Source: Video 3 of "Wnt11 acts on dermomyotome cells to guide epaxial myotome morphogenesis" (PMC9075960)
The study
The authors use living medaka (Oryzias latipes) embryos to ask how the dorsal muscle blocks on either side of the neural tube come to cover it, a process they call dorsal somite extension, and what the transcription factor gene zic1 and its targets do in it. They film dorsal dermomyotome (DM) cells and related cells in wild-type embryos and in a zic1/zic4 enhancer mutant.

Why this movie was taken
It is part of the description of the later phase of the process in embryos without the mutation. A Tg(zic1:GFP) embryo at 4.5 days post fertilisation is seen in dorsal view, anterior to the left, 10th somite in the centre. GFP, shown in grey, reports zic1 promoter and enhancer activity; zic1 is expressed in dorsal somite cells and also in neural tissue. The yellow arrowhead marks one representative mesenchymal DM cell, a type found between the left and right somites. Single panel; confocal z-stacks every 10 min; printed clock in minutes, 0 to 790. Scale bar 50 µm.

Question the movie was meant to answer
How do the mesenchymal DM cells behave over time, in shape and in position?

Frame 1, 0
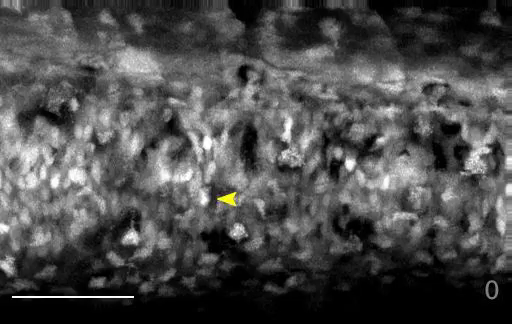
The dorsal trunk is at the stage when the left and right epaxial myotomes are closing over the neural tube, a process that ends with muscle covering the cord. Each dorsal somite carries a dermomyotome, a sheet of mostly undifferentiated cells outside the muscle that can supply muscle precursors and dermal cells in fish. Some dermomyotome (DM) cells lie as mesenchyme between the opposing somites, where they could lead the advancing tips, fill the gap or be pushed aside. Following one of them tests which.

At the start, the midline territory is already packed with small, rounded to spindle-shaped zic1:GFP-positive cells, with a few unlabelled spaces between them. Along one flank, larger, smoother, lengthwise tissue with oblique boundaries is probably segmented myotome. The marked cell is bright and compact, with no clear long protrusion, and lies at the end of a short transverse file of bright cells. GFP intensity varies greatly between neighbours, so zic1 enhancer activity, or the amount of stable GFP inherited, differs from cell to cell. Because the neural tube also expresses zic1, some of the dense signal may be neural cells beneath, and GFP alone does not identify a DM cell. A single frame cannot show whether any of these cells are migrating.

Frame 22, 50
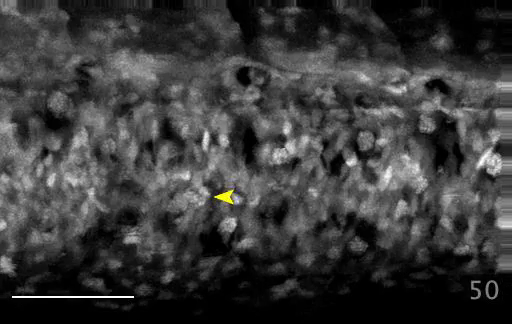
The marked DM cell begins to change outline without travelling, as expected of a mesenchymal cell probing its neighbours. Compact at first, it broadens over 10–20 min into a wedge with a short sideways extension. From 30 min a wider, speckled, fringed mass lies there, and by 50 min it is irregular and grainy, with a smoother bright part at its posterior side. Its texture matches the rounded, granular cells nearby, so this mass is probably the DM cell overlapping a granular neighbour rather than one cell spreading. The straight fringes at 30 min could come from movement during the scan. Actin-driven protrusion probably underlies the earlier wedge.

Motility differs between cells: a rounded cell beside the nearby unlabelled space moves about 4 µm, anteriorly and towards the marked cell, while a bright spindle cell on the other side of the marked cell hardly moves. The lengthwise tissue and its boundaries stay put, so no somite advance is evident yet. GFP dims by a similar fraction in the flank and the mesenchyme, which suggests bleaching or display rather than zic1 enhancer shutdown in the marked cell.

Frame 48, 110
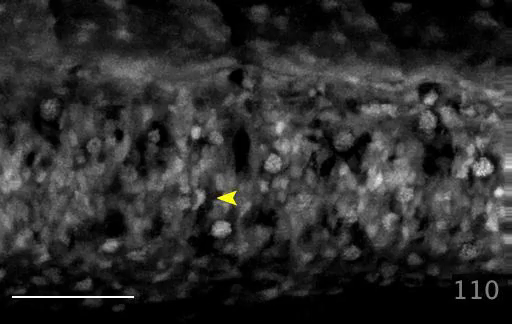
The marked DM cell becomes distinct from its surroundings and keeps remodelling in place. By 60–70 min the broad, speckled mass resolves into two parts, a grainy body on the anterior side and a small, bright, smooth wedge, which is the marked cell. Most of the earlier apparent broadening therefore came from a granular neighbour lying against or beneath it. The wedge flickers in outline until about 100 min, then by 110 min the cell is narrow and elongated towards the flanks. Its centre stays within a few micrometres, with no sustained crossing of the midline. Cycles of actomyosin contraction and protrusion would explain the remaining changes, though tilting in depth could also narrow its outline.

Other cells also change shape. The rounded neighbour loses its tapered side and becomes oval, and the anterior step it takes at 110 min is shared by the surrounding tissue. Posteriorly, a lobed granular cell pressed against a smooth bright cell rounds up by 70–80 min into a compact ball about 8 µm wide, while a short spindle cell beyond them stays bright and in place. Several unlabelled spaces persist, and the flank's oblique boundaries show no medial advance, so cells are reshaping locally without detectable gap closure.

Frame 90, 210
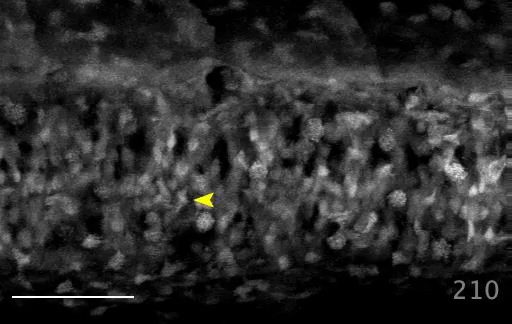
The mesenchyme between the somites keeps remodelling while the marked DM cell holds its place. It is tapered towards one flank at 120 min, faint around 140–160 min, compact again by 170 min and angular with short points by 210 min. Its roughly 7–8 µm anterior shift comes almost entirely in three steps of about 3 µm, at 140, 150 and 160 min, which the myotome and the whole mesenchyme make together, so it reflects drift or frame alignment rather than growth or migration. The rounded neighbour rounds up further and ends about 2 µm closer, a modest local rearrangement.

Posteriorly, a bright granular cell extends a side lobe by 120 min, is elongated at 170 min, is rounder by 190 min and changes outline again by 210 min. Slender, pointed cells also become clearer there, consistent with protrusive mesenchyme, although a shift in focal depth could reveal them. The granular cell could instead be a pigment cell: medaka leucophores begin to appear along the dorsal midline at 3.5–4 days and fluoresce in the GFP channel without any transgene [PMC3974636].

At the myotome edge, an unlabelled space holding a cell enlarges, its empty part growing by roughly three quarters in area, mostly between 170 and 200 min. Unlabelled gaps persist, and the myotome shows no clear medial advance.

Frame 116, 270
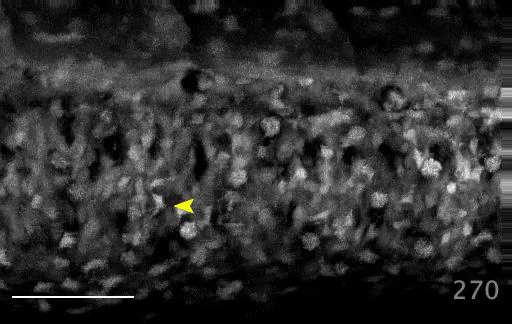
The mesenchyme keeps changing shape cell by cell, and the marked DM cell still remodels without migrating. It is forked at 230 min, curves into a small cup around a dark hollow by 240–250, is narrow and bright with its long axis towards the flanks at 260, and is angular with short points again at 270. It is therefore already curved before any cell lies in the hollow. It shifts about 10 µm anteriorly, but the rounded neighbour and the flank boundaries do the same, mostly in one step between 240 and 250 min, and its own net displacement is only 1–2 µm.

The rounded, granular cells behave differently. One nearer the flank gains roughly 9 µm anteriorly on its surroundings, about 6 µm of it between 230 and 240 min. Another leaves a stacked pair on the far side of the marked cell and moves about 5 µm towards it between 250 and 260. Such bursts suggest active movement through loose mesenchyme. Their granular look fits pigment cells, perhaps leucophores, better than DM cells, although this movie cannot identify them.

Posteriorly, part of an elongated bright cell becomes a compact ball about 4 µm wide by 240 min, perhaps retraction or a dying fragment. The unlabelled space at the myotome edge narrows and is wide again by 270, so its outline fluctuates. At its edge a very bright small cell appears at 260 and is gone at 270, perhaps a passing immune cell. The myotome shows no clear medial advance.

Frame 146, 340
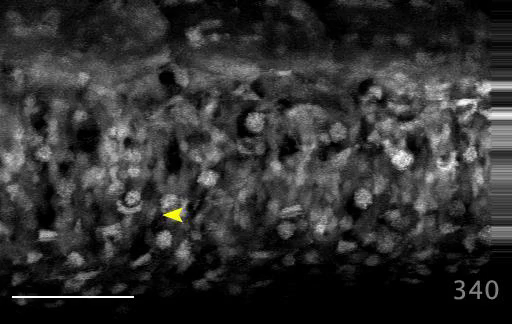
A rounded, granular cell moves into the hollow side of the marked DM cell, which then wraps it, the most striking shape change so far. At 270 min the granular cell lies on the far side of the DM cell from the nearer myotome. By 280 it is probably the same cell that fills the concavity, a move of about 9 µm in ten minutes. The DM cell then forms a bright curved rim around it, and from 310 to 340 min is a thin crescent cupping it. As the rim slides round, the DM cell's own centre shifts about 5–6 µm away from the nearer myotome, while the granular cell hardly moves after 280. A soft mesenchymal cell spreading along its neighbour's surface, or being pushed aside by it, would explain this, although overlap in depth could mimic cupping. The DM cell's anterior shift of nearly 10 µm comes in one step at 340 min and matches the flank boundaries, so it is carried with the tissue.

Its surroundings are less stable: another rounded cell becomes distinct just posterior to it by 320 min, having moved in or risen into focus. Farther posteriorly, a bright cell changes from a broad patch to an angular U shape, then to a smaller hook. The compact ball there dims from about 300 min and is no longer distinct, compatible with clearance of a dying fragment or loss of focus. Unlabelled gaps persist, and the myotome shows no clear medial advance.

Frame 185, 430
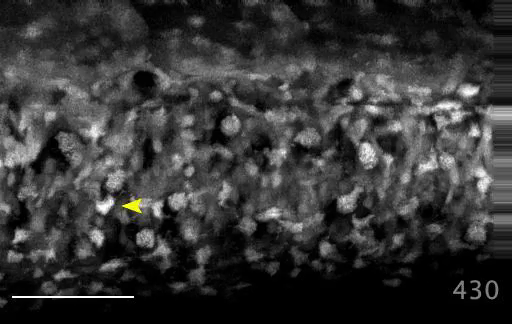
The marked DM cell gives up its crescent form as the rounded, granular neighbour it was cupping moves away. The crescent thickens into a pointed cup by 370 min and still hugs that neighbour at 380. From 390 they separate, and the DM cell is a compact cup with short points at 400, then a bright star at 410 and a wedge at 430. Their centres go from about 5 to 10 µm apart, with the neighbour doing most of the moving, towards the nearer myotome. This supports shape change by contact and probably actomyosin contraction afterwards. The DM cell also brightens by about half relative to its surroundings, as rounding up could do by concentrating its GFP. It drifts back about 2–3 µm towards the nearer myotome, and its roughly 10 µm anterior shift, nearly all at 430, matches the flank landmarks, so it still holds its place.

A second hollow is filled nearby. Posterior to the marked cell, another bright mesenchymal cell borders a dark space at 350–360 min, and a granular cell that had been edging away from the nearer myotome jumps about 8 µm into it by 370 and stays. Anteriorly, an unlabelled gap becomes occupied: a granular cell at its edge enters by 410, beside a second, dimmer one, and at 430 an elongated granular body about 12 µm long lies there. Mobile granular cells, perhaps pigment cells, can thus fill local spaces, though their identity is uncertain. The myotome shows no clear medial advance.

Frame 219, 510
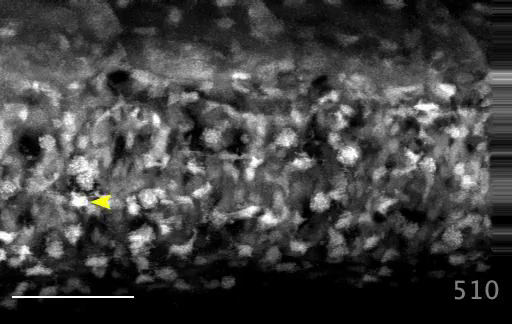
The marked DM cell cycles through extension and retraction while holding its place. Star-like at 440 min, it is three-cornered at 450, draws out along the body axis at 470, shows a thin anterior point at 490, and is a compact block again at 510. This fits brief protrusions that do not pull the cell body forward, although scan streaking may exaggerate the thinnest point. Its roughly 10 µm anterior shift comes almost entirely after 490 min and matches the flank landmarks, so the whole tissue carries it.

The granular neighbour it once cupped lengthens after 480 min into a two-lobed body about 14 µm long. It may be elongating, or a second cell may have come alongside; the images cannot separate these. Farther posteriorly, a rounded granular cell drifts steadily about 5 µm away from the flank, so motility still differs between cells.

The anterior gap reopens by 440 min as the granular body withdraws to its edge, where a rounded cell remains at 510. Its earlier filling was therefore a transient visit, not closure. The myotome shows no clear medial advance.

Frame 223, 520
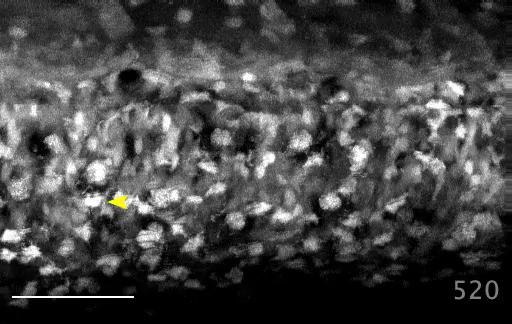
The marked DM cell stays in place and remodels only slightly. Its compact block becomes a bright, smoother oval with its longer axis along the body. It moves about 5–6 µm posteriorly, but the flank and the whole mesenchyme move about 4–5 µm the same way, leaving only about 1 µm of its own. A single-step reversal shared by every tissue is drift or image alignment, since growth would not run backwards.

The larger change is in the neighbour the DM cell once cupped. The two-lobed granular body is replaced by a single bright, round cell about 9 µm across, now farther from the DM cell. An elongated cell may have rounded up, or two overlapping cells may have separated, with one leaving focus; the smaller bright cell beside it is a candidate, but ten minutes between frames leaves this unresolved. Rounding alone does not show mitosis, as no division is seen.

The rounded cell at the anterior gap becomes bean-shaped without closing it, and the myotome shows no clear medial advance.

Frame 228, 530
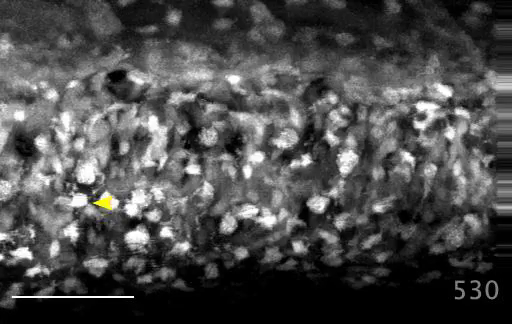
The marked DM cell holds its place and keeps remodelling. Its smooth oval becomes a blockier body with a dimmer extension about 6 µm long on its anterior side, perhaps a new protrusion, although a neighbouring cell lying against it would look the same. The cell shifts about 6 µm anteriorly, but so do flank and midline landmarks, cancelling the previous posterior jump and strengthening the case for embryo drift or image alignment. Its round, bright neighbour stays about 12 µm away with no sign of division.

Just posterior, a long granular body is replaced by two compact bodies lying side by side, and another cell becomes distinct next to them. Overlapping mesenchymal cells may have pulled apart, or one may have divided, but no mitotic figure is seen. Many cells across the field also look brighter and crisper, so a change in focus or contrast could contribute, and this is not evidence of rising zic1 activity.

The cell at the anterior gap rounds up from its bean shape, leaving the gap open. The myotome shows no clear medial advance.

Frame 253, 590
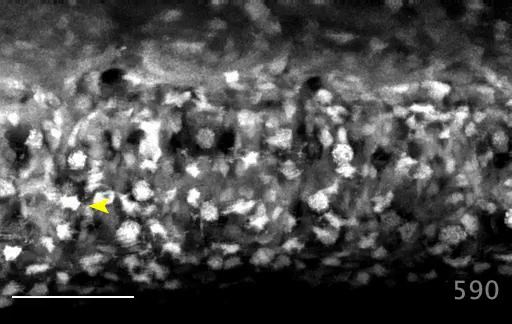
The marked DM cell extends and retracts again, still without migrating, but by less than its outline suggests. Blocky at 530 min, it is star-like at 550 and cup-shaped at 560, and by 580 it is an oblique bright body about 9–10 µm long that shortens to an angular body about 8 µm long at 590. A dimmer body lies against its anterior side from the start and rounds up at 540, and by 580 a dim strand there brings the combined outline to nearly 16 µm. Much of that strand stays behind at 590, separated from the cell by a narrow gap. The strand is therefore probably, at least in part, a dim neighbouring cell rather than one long protrusion, although a thin process cannot be excluded. The cell's net anterior shift of about 4 µm is mostly shared by flank landmarks.

The round granular neighbour elongates by 550 and resolves by 560 into a round cell and a streaked one. The round cell moves away, from about 11 to 17 µm from the DM cell. Separation of overlapping cells seems likelier than division, as no mitotic figure is visible.

Farther posteriorly, bright cells form a curved strand by 570 and are rounded and separate again by 590. The anterior gap stays open, and the myotome shows no clear medial advance.

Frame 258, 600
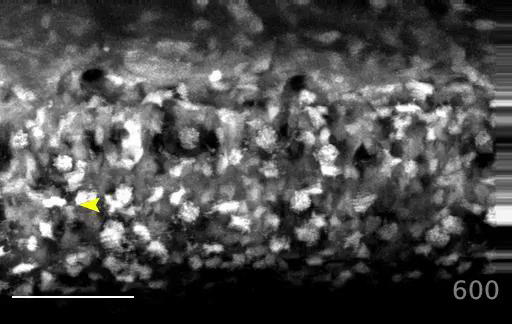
The marked DM cell still holds its place and begins another mild elongation. Its angular body, about 8 µm long, becomes a flatter block of nearly 10 µm along the body axis, with the dim strand again touching its anterior side. Such a small change could be remodelling or a tilt in depth. Its roughly 7 µm anterior shift is matched by the flank and the whole mesenchyme in one step, so it is not the cell's own.

Nearby mesenchyme changes more. A tall bright cell between the marked cell and the flank gains a foot reaching anteriorly, becoming a hook around a dim space, probably by protrusion, though a neighbour lying against it would look similar. Just posterior to the marked cell, a round cell and an angular one, separate at 590, now touch after relative shifts of about 2 µm each. Contacts between these cells are therefore changing locally, while unlabelled gaps persist and the myotome shows no clear medial advance.

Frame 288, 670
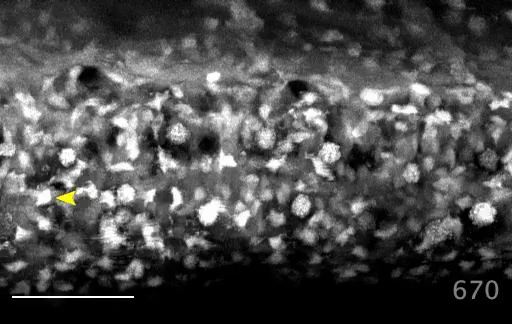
The marked DM cell stays elongated along the body axis for most of this interval, pointed at 640 min and flat at 660, then draws in to a compact block about 6 µm wide by 670. It shifts about 4 µm anteriorly and flank landmarks only 1–2 µm, so at most a small step is its own. Change of shape still outpaces travel.

Posterior to it, a rounded granular cell and a bright spindle-shaped neighbour, separate at 600, touch by 640, form one continuous outline at 660, and appear as a single compact bright body about 10 µm across at 670. The spindle has probably retracted onto or over its partner; overlap in depth is likelier than fusion. Nearby, a wedge-shaped cell becomes a crescent. At the midline side of the unlabelled space, a slender upright cell keeps its shape, while the bright cell beside it goes from rounded at 620 to star-shaped at 650–660, then abuts the slender cell at 670 so that the two look like one triangle. Drawn-out points at 650 are expected of a cell pulling on local attachments.

The hook-shaped cell breaks into dimmer patches, so its form was transient or has left focus. The myotome shows no clear medial advance.

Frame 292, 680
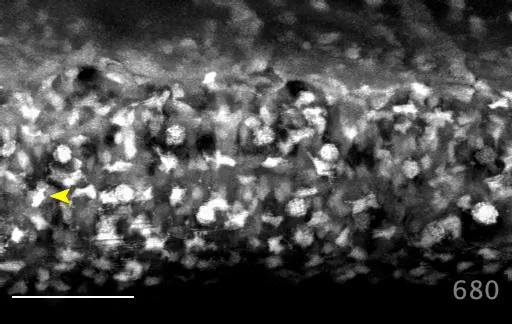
The marked DM cell goes from compact back to extended, still without leaving its place. Its block about 6 µm wide becomes a narrower oblique body roughly 9 µm long, with one end pointing towards the flank. It moves about 2 µm anteriorly while nearby landmarks move 1–2 µm, so little of the shift is its own.

Posteriorly, the compact body that formed at 670 min resolves into a round cell with a bright, angular arm curving over its side. This supports the earlier reading that one mesenchymal cell had drawn over another, and argues against fusion. The crescent cell draws into a compact block. Beside the unlabelled space, the mobile cell of the touching pair flattens into a spindle along the body axis, while its slender upright partner is unchanged. Closer to the marked cell, an angular cell stretches until it touches its round, granular neighbour. Rapid protrusion and contraction probably drive these changes in contact, though tilt in depth may contribute. The myotome shows no clear medial advance.

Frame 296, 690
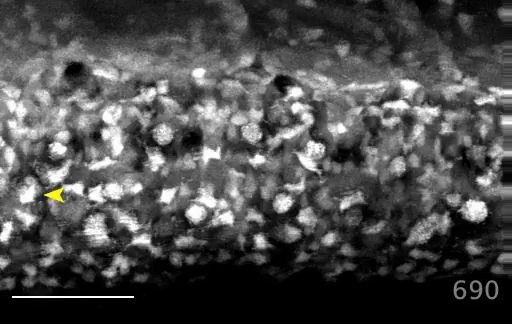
The marked DM cell draws in again without leaving its place: its narrow oblique body becomes a broader wedge about 8 µm long, with a dimmer rounded patch on its flank side that could be its own thin edge or a cell beneath. Its roughly 5 µm anterior shift matches the spaces at the myotome edge, so essentially none is its own.

Contacts between neighbours keep turning over. The angular cell that had stretched onto its round, granular partner now shows a narrow gap from it. Posteriorly, the spindle near the unlabelled space thickens and raises a sharp point at its posterior end within ten minutes; still joined to the slender upright cell at its other end, it looks star-like. Farther back, a bright cell beside a round, granular one thins into a crescent with a long tail, resembling the marked cell's earlier cupping and suggesting that spreading over neighbours is not unique to it.

A round cell between the marked cell and the flank moves about 3 µm posteriorly relative to its surroundings. The myotome shows no clear medial advance.

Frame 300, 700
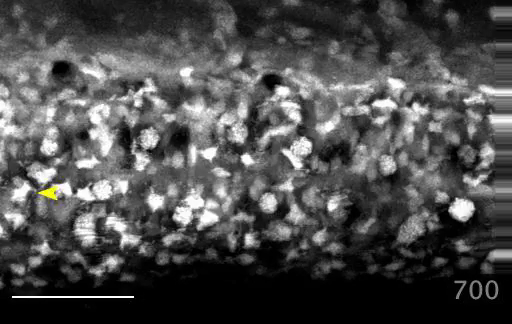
The marked DM cell extends again: its broad wedge becomes angular, with a short point on its posterior side. It shifts about 3 µm anteriorly while landmarks at the myotome edge and midline shift about 5 µm, so it ends roughly 2 µm posterior relative to its surroundings. The new point could account for much of that offset, so this is remodelling rather than clear migration.

Nearby, the angular cell separated from its round, granular partner at 690 min flattens into a wedge and touches it again, so that contact is repeatedly broken and remade. Another blocky cell farther posteriorly becomes star-like. Near the unlabelled space, the touching pair comes apart: the mobile cell becomes a compact triangle centred about 4 µm farther posterior, with a faint bridge still reaching the slender upright cell, which stays where it was. It has probably released or pulled in that side.

The crescent with a long tail shortens and thickens against its granular neighbour, so that tail was brief. The myotome shows no clear medial advance.

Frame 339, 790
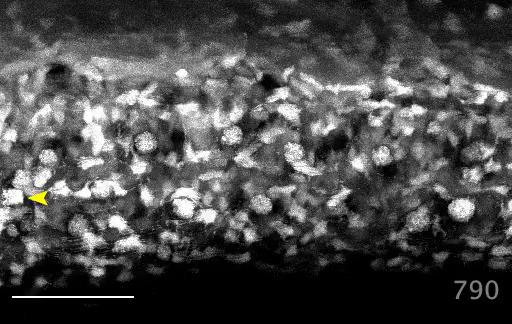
The marked DM cell ends the movie as it began, reshaping repeatedly while making little headway. It is compact at 710 min, hooked at 730, ragged at 740, drawn out along the body axis at 760 and a rectangular block about 9 µm long at 790. By then it lies within a micrometre or two of the anterior edge of the image, so any anterior protrusion would be cut off. It shifts about 3–4 µm anteriorly and the spaces at the myotome edge about 1.5 µm, leaving roughly 2 µm that shape change could explain.

Cupping recurs posteriorly: a round, granular cell and an adjoining bright cell merge in outline by 770, then appear at 790 as a round cell capped by a bright rim. Another bright cell, first anterior to its granular neighbour, can be followed in contact with it at every time point as it slides round to the posterior side and ends elongated. The wedge beside the marked cell resolves into a granular round cell and a smooth bright one, which had probably overlapped; no mitotic figure is seen.

The myotome still shows no clear medial advance. These DM cells thus look protrusive yet mostly local, perhaps exploring or holding the gap rather than leading closure; testing that would require perturbing them.

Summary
Between the left and right somites, zic1:GFP-positive mesenchyme, including the marked dermomyotome (DM) cell, occupies the territory that the epaxial myotomes must cover. Over 790 min, these cells changed shape and contacts every 10–30 min, probably through actomyosin-driven protrusion and contraction. The marked cell was compact at 0, partly hidden by a granular neighbour at 30–50, and forked, cupped or pointed at 230–270. It formed a crescent around a granular cell at 310–340, became star-like at 410–440, lengthened modestly at 560–580, and was block-shaped at 790. It shifted about 79 µm anteriorly, but a space at the myotome edge shifted about 77 µm. Most of that shared movement came in about a dozen abrupt steps, one of them backwards, so it is drift or frame alignment. Relative to the tissue, the cell stayed within a region about 8 µm across and ended 2–3 µm from its start. Rounded, granular cells moved farther, in bursts of 6–9 µm per 10 min, and entered hollows and gaps. No clear medial advance of the myotome was seen, so the movie shows active mesenchyme rather than closure of the dorsal midline. GFP brightness halved by about 100 min and rose again from about 300 to 540 min, by similar factors in myotome and mesenchyme, and cannot be read as zic1 regulation.

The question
For the marked cell, the answer is fairly clear: it repeatedly extends, retracts and wraps neighbours, but largely keeps its position. Shape change is best shown at 230–270, 280–340, 390–450 and 640–680 min. Comparing 0, 270, 520, 670 and 790 with the surrounding tissue shows only a few micrometres of net movement, with no sustained travel towards either flank. The largest excursion of its own, about 5–6 µm sideways at 300–340 min while it wrapped the granular cell, was partly reversed after they separated.

For mesenchymal DM cells generally, the movie answers only partly. Smooth bright neighbours show similar remodelling, and some move more, but zic1 is also active in neural tissue, depth is not resolved, and only one cell is marked. Whether this behaviour helps the somites close is not tested.

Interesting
1. Bright cells repeatedly cup rounded, granular neighbours (280–380, 680–690, 780–790 min). The marked cell was already curved around a dark hollow at 240–250, and the granular cell entered it by 280; a second hollow was filled the same way at 370. Granular cells may therefore move into spaces lined by mesenchyme, rather than being engulfed. I am moderately sure of the order, less of direct contact, because cells may overlap in depth. Sparse membrane labelling with faster, optically sectioned imaging would test it.

2. The mobile granular cells, about 8–9 µm wide, are probably leucophores. In other work, medaka leucophores first appear dorsally at 3.5–4 days, align on the trunk midline by 7 days, and fluoresce through a GFP filter without any transgene [PMC3974636]; the study's movie at 5.5 days shows larger granular cells in a row near the midline. Their presence and movement are clear, but their identity is inferred, and immune cells or a DM subtype remain possible. Spectral imaging and pigment-cell markers would separate these.

3. Two spaces at the myotome edge, probably segmentally repeated, move gradually from about 78 to 86 µm apart, mostly after 300 min, and anterior and posterior parts of both myotome and mesenchyme separate by a similar proportion. This may be axial growth beneath the shared drift. Confidence is moderate, since straightening or tilt could also do it. Tracking several somite boundaries in three dimensions, with a fixed reference, would test it.

